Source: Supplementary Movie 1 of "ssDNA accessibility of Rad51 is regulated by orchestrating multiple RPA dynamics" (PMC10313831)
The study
The authors use purified budding yeast proteins, single-molecule imaging and a stochastic model to study how many molecules of RPA, the main eukaryotic single-stranded DNA (ssDNA)-binding protein, bind to long ssDNA.

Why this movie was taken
It shows their three-step low-complexity ssDNA curtain assay. There are no cells. Long ssDNA of repeated TG-rich-template sequence, made by rolling-circle replication and varying in length, is tethered by one end to a lipid bilayer in a flow chamber and collects at barriers. Green is RPA-MeGFP, RPA carrying a monomeric GFP; the DNA itself is not stained. Wide-field TIRF microscopy, 488 nm laser, 100 ms exposure, single panel. Printed labels give the phase: 0-30 min, 10 pM RPA-MeGFP; 30-40 min, 25-fold (250 pM) RPA-MeGFP. Buffer contains 150 mM NaCl; flow is 0.4 mL/min in both phases. The frame interval and scale are not stated.

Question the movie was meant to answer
How do the green intensity and the length of the RPA-ssDNA complexes behave over time at each RPA concentration?

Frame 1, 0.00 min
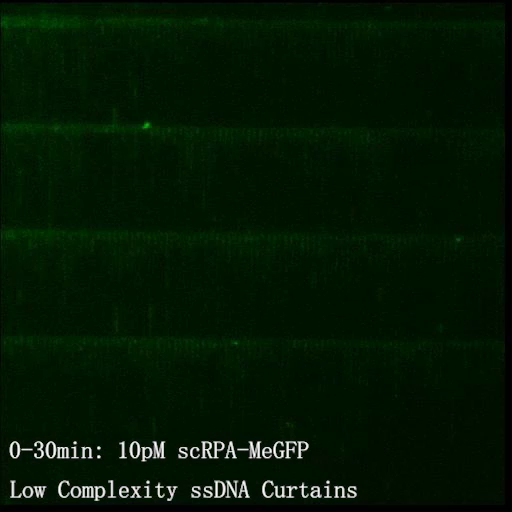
RPA, a heterotrimer of Rfa1, Rfa2 and Rfa3 in yeast, coats ssDNA during replication and repair. From other work, it grips roughly 20-30 nucleotides through several OB folds that can let go and rebind individually, so a bound molecule can shift its footprint, make room for a neighbour or be replaced by free RPA. Bare ssDNA is very flexible and coils up even under flow. RPA stiffens and extends it, and the TG-rich-template repeat should limit the base-paired hairpins that would compete with binding.

Here each ssDNA is held by one end on a fluid bilayer, and flow pushes it against a barrier. Because only RPA-MeGFP fluoresces, brightness reports how much RPA is bound, while the visible length reports extension of the RPA-coated DNA. The experiment asks whether binding levels off at 10 pM, and whether 25-fold more RPA can add molecules to that complex.

At the start, RPA coverage appears low. Dim, closely spaced signals line four barriers, and only faint streaks reach into the gaps, suggesting that some RPA is already bound along extended ssDNA. Most DNA is probably sparsely coated, though unlabelled strands cannot be seen. Rare bright spots are probably aggregates, and uneven illumination may exaggerate differences across the field.

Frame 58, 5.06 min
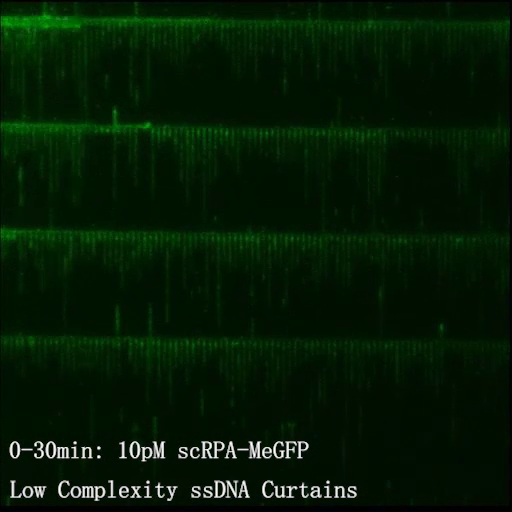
RPA-MeGFP is steadily loading onto the ssDNA at 10 pM, and binding has not levelled off. Over five minutes, faint traces become a dense curtain of separate strands below each barrier, while the spaces between strands stay dark, so the added signal is DNA-bound RPA rather than free protein. RPA's association is fast per molecule in other work, so this minutes-long filling probably reflects how rarely so dilute a protein meets each site.

RPA brightens many strands along their visible length, consistent with binding at scattered sites rather than a front spreading from the tether. More strands now reach far from the barriers, but several long ones were faintly traceable early and brightened in place. The apparent lengthening therefore combines better visibility with possible RPA-driven extension, which this interval cannot separate. Unequal strand lengths fit rolling-circle products. The bright spot at the second barrier did not brighten along with the strands, supporting an aggregate.

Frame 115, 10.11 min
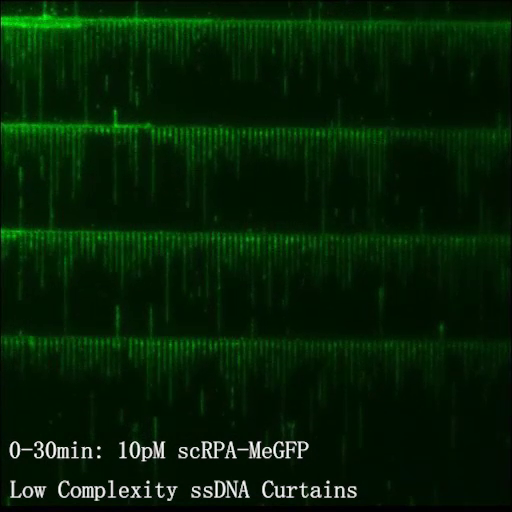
RPA-MeGFP keeps accumulating on the ssDNA at 10 pM, now mainly by filling in strands that were already extended. Strands brighten gradually along their visible length with no obvious jump or plateau, while the background between them stays dark. Net binding therefore still outpaces dissociation and any photobleaching.

The complexes change little in length: many long strands below the second and third barriers end about where they did at 5 min, despite being clearly brighter. This suggests that much of their visible extension came early, with later RPA probably occupying remaining gaps without stretching the DNA much further. Some short strands look longer, but their faint ends may simply have become visible. Sharper strands could mean that denser RPA and flow hold the DNA straighter, though stronger signal alone would also sharpen them. As gaps shrink below a full footprint, further loading would probably require bound RPA to shift or partly release, but these frames cannot show that.

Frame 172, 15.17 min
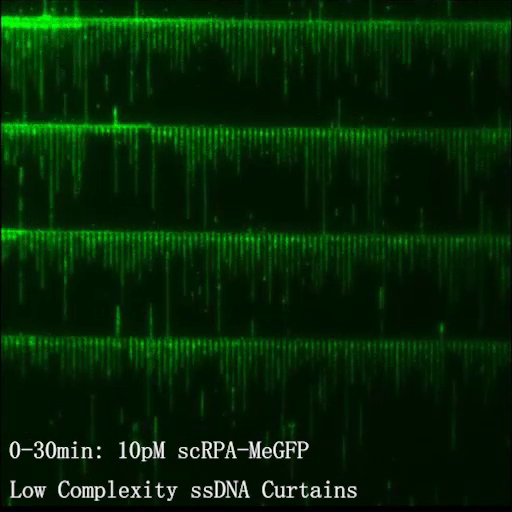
RPA-MeGFP is still accumulating on the ssDNA halfway through the 10 pM phase, and loading has hardly slowed. Outer, isolated strands gain about as much signal in these five minutes as in the previous five, while the gaps between strands stay dark. Many sites therefore probably remain open, and at so low a concentration the rate is likely set by how rarely RPA arrives rather than by crowding.

Extension now looks largely uncoupled from loading. Strands brighten by roughly half, yet their typical length grows only a few percent, and individual ends move back and forth. This probably reflects thermal motion of a flexible polymer under flow. It supports the earlier reading that later RPA mainly fills gaps on DNA already held out. One exception is abrupt: around 11.1 min the first of three isolated strands below the second barrier loses about its last fifth within seconds and does not recover it. Breakage of the ssDNA would explain so sudden a loss better than gradual compaction by RPA. Brightness alone cannot show whether neighbouring RPAs are giving up part of their footprint.

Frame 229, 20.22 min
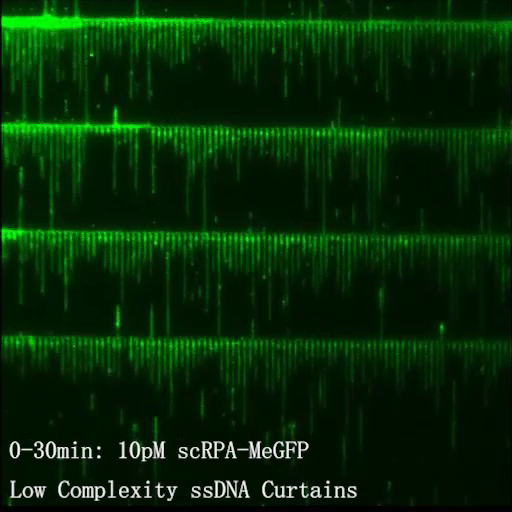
RPA-MeGFP keeps loading onto the ssDNA at 10 pM at nearly the earlier pace. Isolated outer strands gain about a quarter more signal over these five minutes while the gaps stay dark, so binding still clearly exceeds loss and the complexes are not yet saturated.

Typical strand length changes by only a couple of percent, so most of this RPA joins DNA that is already extended. One isolated strand below the second barrier behaves differently. It draws back by about a tenth of its length, and from about 19.4 min its tip carries a bright spot and stops wavering, while its neighbours' tips still move back and forth. A free polymer end in flow should keep fluctuating, so this tip has probably stuck to the surface in a partly retracted position. Its shortening is therefore weak evidence for RPA-driven compaction.

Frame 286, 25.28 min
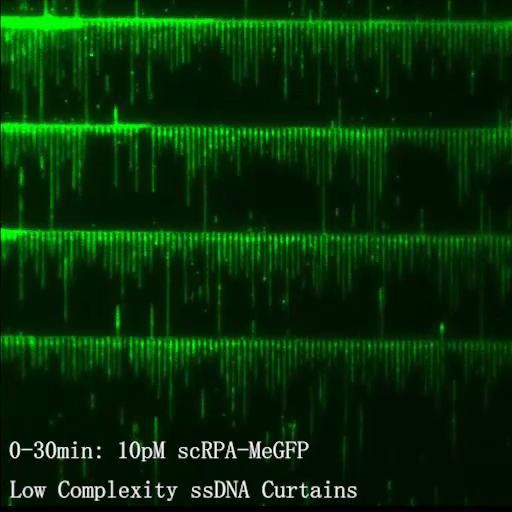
RPA-MeGFP is still loading onto the ssDNA at 10 pM, with no clear plateau. Isolated outer strands brighten by about another fifth over five minutes, close to the previous gain, and the spaces between them stay dark. From other work, RPA stays on ssDNA for hours when none is free but exchanges when free RPA is present (PMC3912175), so some of the bound molecules may also be turning over. Photobleaching would make the true gain larger than it looks.

The complexes keep their extension while they brighten: typical length does not change. One long strand below the third barrier reaches farther out, then partly draws back, as expected of a flexible polymer in flow. The strand with the bright tip below the second barrier holds exactly the same end position throughout, again fitting a tip stuck to the surface. Because loading continues, the DNA at this stage probably still has open sites, and any increase seen at higher concentration need not come only from bound molecules making room.

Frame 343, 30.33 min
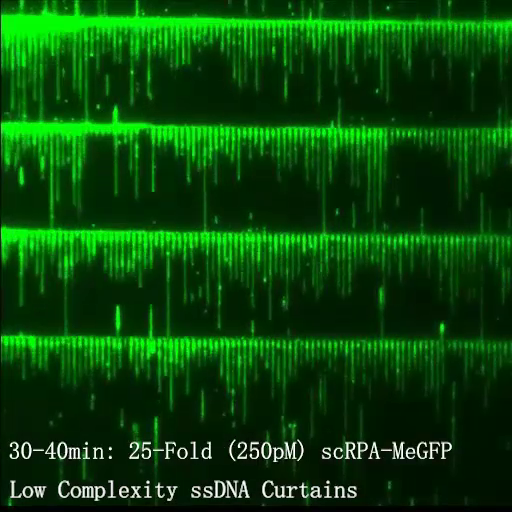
RPA-MeGFP now loads many times faster, so the 10 pM coverage was far from the maximum the ssDNA can hold. The strands brighten slowly until about 29.1 min, then rise together at all four barriers. The 250 pM label appears at about 28.7 min by calculated time, shortly before the rise, as expected if new protein takes a short time to reach the DNA.

Free RPA and glare make the spaces between strands hazier, but the strands gain more, so most of the added signal is probably bound protein. More frequent RPA arrivals would fill sites left open at 10 pM. They could also capture nucleotides as neighbours partly release them, leaving each RPA a smaller footprint.

The strands also begin to lengthen as they brighten, typically by about 4-5% in the first minute. Brightening alone had not done this at 10 pM, and the strand whose tip is stuck below the second barrier brightens without its end moving. The lengthening is therefore probably real extension. Two strands below the second barrier lost their outer reach at about 27-28 min, before the rise, so the extra loading did not cause that retraction or possible breakage.

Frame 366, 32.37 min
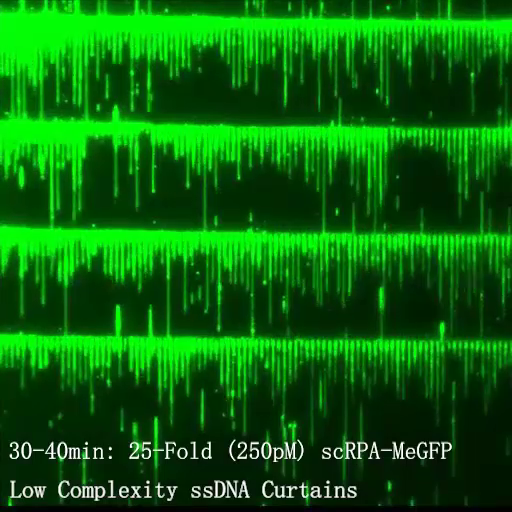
RPA-MeGFP keeps loading at the same high rate, with no plateau: at 250 pM isolated strands now carry roughly twice the signal they had at the end of 10 pM. The strands gain more in two minutes than in the last ten minutes at 10 pM, although signal near the barriers saturates the display. The open spaces become hazier, but less than the strands brighten.

The complexes lengthen as they load. Most strands at all four barriers now end farther out, typically by 12-17% compared with 10 pM. The bright-tip strand below the second barrier is a useful exception: it brightens strongly while its stuck tip does not move, so brightness alone does not make an end appear to advance. Single-molecule stretching studies found that higher RPA concentration makes tethered ssDNA stiffer and more extended (PMC4365408), which fits here.

More RPA therefore sits on DNA that is also being drawn straighter. Filling of open sites probably contributes much of this. If displayed brightness is proportional to bound RPA, narrowing every footprint from 30 to 20 nucleotides would add only about half. Tighter packing, or exchange of bleached RPA for fresh RPA, could add to it.

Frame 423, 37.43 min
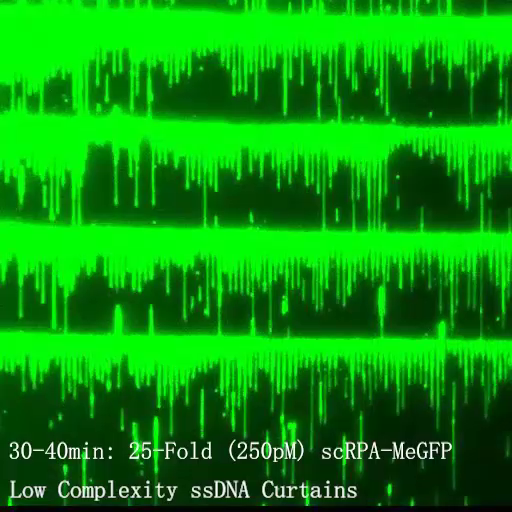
RPA-MeGFP loading onto the ssDNA at 250 pM slows markedly in this interval. Isolated outer strands gain much of their added signal by about 34 min and then rise only slowly. Signal near the barriers has saturated into a solid band, and glare makes the gaps much hazier, so neither can be used to judge loading or length.

The complexes have also lengthened further, with most of the change early: by about 36 min the longer strands reach roughly a fifth farther than at 10 pM. The bright-tip strand below the second barrier shows a clear release. Its tip stays fixed until about 33.3 min, then moves outward by nearly a fifth of the strand's length in a minute or two, ending level with its neighbours. This supports my earlier suggestion that it was stuck to the surface and prevented from extending. Denser RPA probably stiffens the DNA or opens remaining folds, letting flow hold it straighter.

The response is not uniform. One long strand below the third barrier loses its outer reach at about 34.6 min, perhaps by breaking. Another there, whose tip had been still, suddenly extends almost to the next barrier at about 37.2 min, probably as a stuck or looped piece comes free. Compaction is not the general response to added RPA here.

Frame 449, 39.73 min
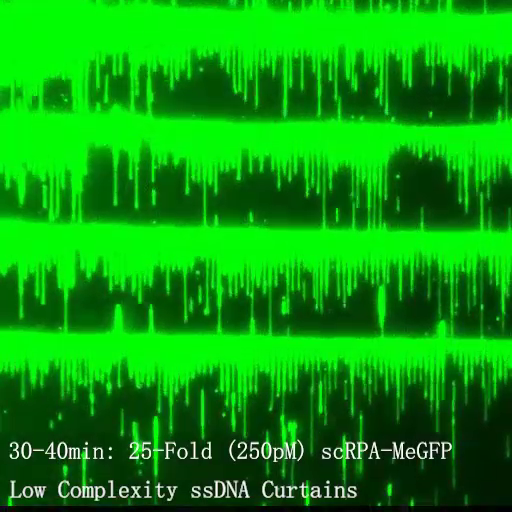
RPA-MeGFP adds little visible signal to the ssDNA over the last two minutes at 250 pM, so net loading has probably slowed a great deal. Isolated strands outside the saturated zone barely brighten, although the haze between strands still rises slightly and the near-barrier signal cannot show whether the complexes have reached their maximum.

Strand length has levelled off too, with small tip movements in both directions. Of the three isolated strands below the second barrier, the middle one reaches slightly farther. The bright-tip strand, whose end is again still, develops a dark gap near its outer end at about 39.0 min. Its outer piece stays in place despite flow, suggesting a break with that piece stuck to the surface, although local RPA loss or DNA dipping out of focus could also explain it. The strand below the third barrier that had just sprung out disappears at about 37.6 min: its inner part goes first, a dim outer piece remains for one frame, then both are gone. This fits a break near the tether, with the freed piece carried away by flow.

Overall, RPA loads slowly and without a clear plateau at 10 pM, then binds much more at 250 pM while the DNA becomes longer. This fits filling of open sites, probably with tighter packing and stiffening of the DNA.

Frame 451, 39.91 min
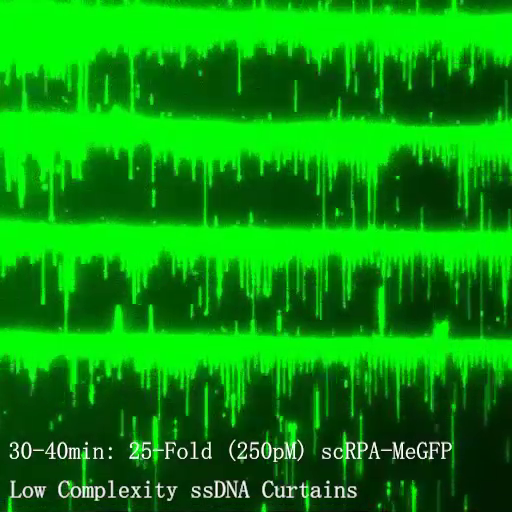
The RPA-coated ssDNA briefly recoils and is then partly stretched out again, probably because flow was paused and restarted, although the movie does not label a stop. Around 39.82 min most strands disappear together below all four barriers while the barrier-side bands remain. Within seconds many are visible again in their old positions. Such a fast, reversible loss is not RPA falling off and rebinding. A tethered polymer without flow would coil back and drift out of the thin evanescent layer. A simple loss of focus fits less well, because scattered strands and spots stay visible.

Those that stay extended are probably stuck to the surface. They include the outer piece of the gapped strand below the second barrier, supporting my reading of an adsorbed fragment. Its two isolated neighbours have not regained their reach. Many others are also missing or short, through incomplete re-extension, sticking or breakage, so this shortening is not RPA-driven compaction.

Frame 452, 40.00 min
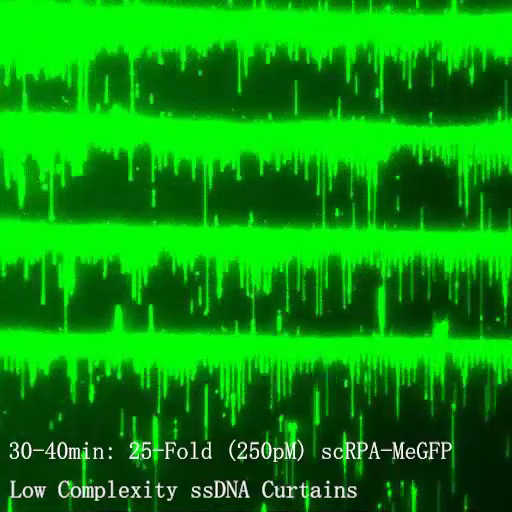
The RPA-coated ssDNA has largely settled after the recoil, with only slight further re-extension in these last seconds. A few short strands near the first, third and fourth barriers reach a little farther out, as expected if returning flow is still pulling out coiled polymer. Most other strands end where they did, and the open areas left by missing long strands stay empty. Those long complexes have therefore not recovered by the end; they may have broken, stuck or stayed coiled, and the movie stops too soon to tell.

The outer piece of the gapped strand below the second barrier holds its place, again fitting an adsorbed fragment. RPA-MeGFP brightness along the visible strands shows no clear change, so this late movement is mechanical and says nothing new about loading. The evidence on RPA loading remains the rise at 250 pM before the recoil, when strands both brightened and lengthened; whether binding reached its maximum stays unresolved.

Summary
RPA-MeGFP coats flexible ssDNA that is tethered to a bilayer and held out by flow, so brightness reports bound RPA and visible length reports how far the coated DNA extends. At 10 pM, RPA loads slowly and fairly steadily from 0 to about 28 min, without a clear plateau. Strand length is mostly set early: at 5 min it is already about nine-tenths of its late value, and it stops changing by about 20 min although RPA keeps accumulating. When 250 pM RPA arrives, with the rise starting at about 29.1 min by calculated time, strands at all four barriers brighten together, reaching roughly twice their 10 pM signal in about three minutes. They also lengthen, by 12-17% at about 32 min and roughly a fifth by 36 min in the longer strands. Both changes then slow. RPA probably fills open sites and may pack more tightly by capturing nucleotides briefly released by neighbours, while stiffening the DNA. Around 39.82 min most strands vanish together and many reappear within seconds, probably as flow pauses and restarts. Several long ones remain missing or short at 40 min.

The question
At 10 pM, intensity rises through the whole phase with only modest slowing (5.06, 10.11, 15.17, 20.22 and 25.28 min), while length increases early and then stays constant. At 250 pM, intensity rises quickly for about three to four minutes and then slowly, and length increases with it (30.33, 32.37 and 37.43 min). The lengthening is unlikely to be only better visibility: brightening at 10 pM from 20 to 28 min moved no typical end, and a strand with its tip stuck to the surface doubled in brightness without its end advancing, then extended once released at 33.3 min. So more RPA binds and the complexes become longer, without general compaction. The 10 pM phase had not saturated, so the extra binding cannot be assigned to tighter packing alone. The final maximum is unresolved because near-barrier signal saturates the display and display linearity is unknown. The shortening at 39.91-40.00 min is probably mechanical.

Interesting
1. Strands lengthen at 250 pM while they load, although they did not lengthen during the last eight minutes of loading at 10 pM. Dense RPA may stiffen ssDNA, as reported in single-molecule stretching (PMC4365408), or open residual folds. Confidence is high that most strands lengthen and low for the cause. Measuring extension against flow rate at each RPA concentration, with a separately labelled DNA end, would test this.

2. At 250 pM, about three minutes of fast loading is followed by much slower gain. The rise in brightness exceeds the roughly 1.5-fold expected if every footprint shrank from 30 to 20 nucleotides, so open sites probably filled too, if brightness is proportional to RPA. RPA may fill accessible sites first, then wait for neighbours to shift; slow protein delivery or exchange of bleached RPA could contribute. Confidence is moderate for two phases and low for the cause. Holding 10 pM until binding truly levels off, calibrated molecule counts and mutants with weakened OB folds could separate these.

3. Single strands lose their outer reach abruptly at different times (11.1, 27-28, 34.6 and 37.6 min), and some tips stop wavering, as if stuck. Strands with still tips stay extended during the late recoil while wavering neighbours collapse, which supports sticking with fairly high confidence. Light-induced breakage is plausible for the abrupt losses, with moderate confidence. Lower laser dose, oxygen scavenging and end-labelled DNA would test this.

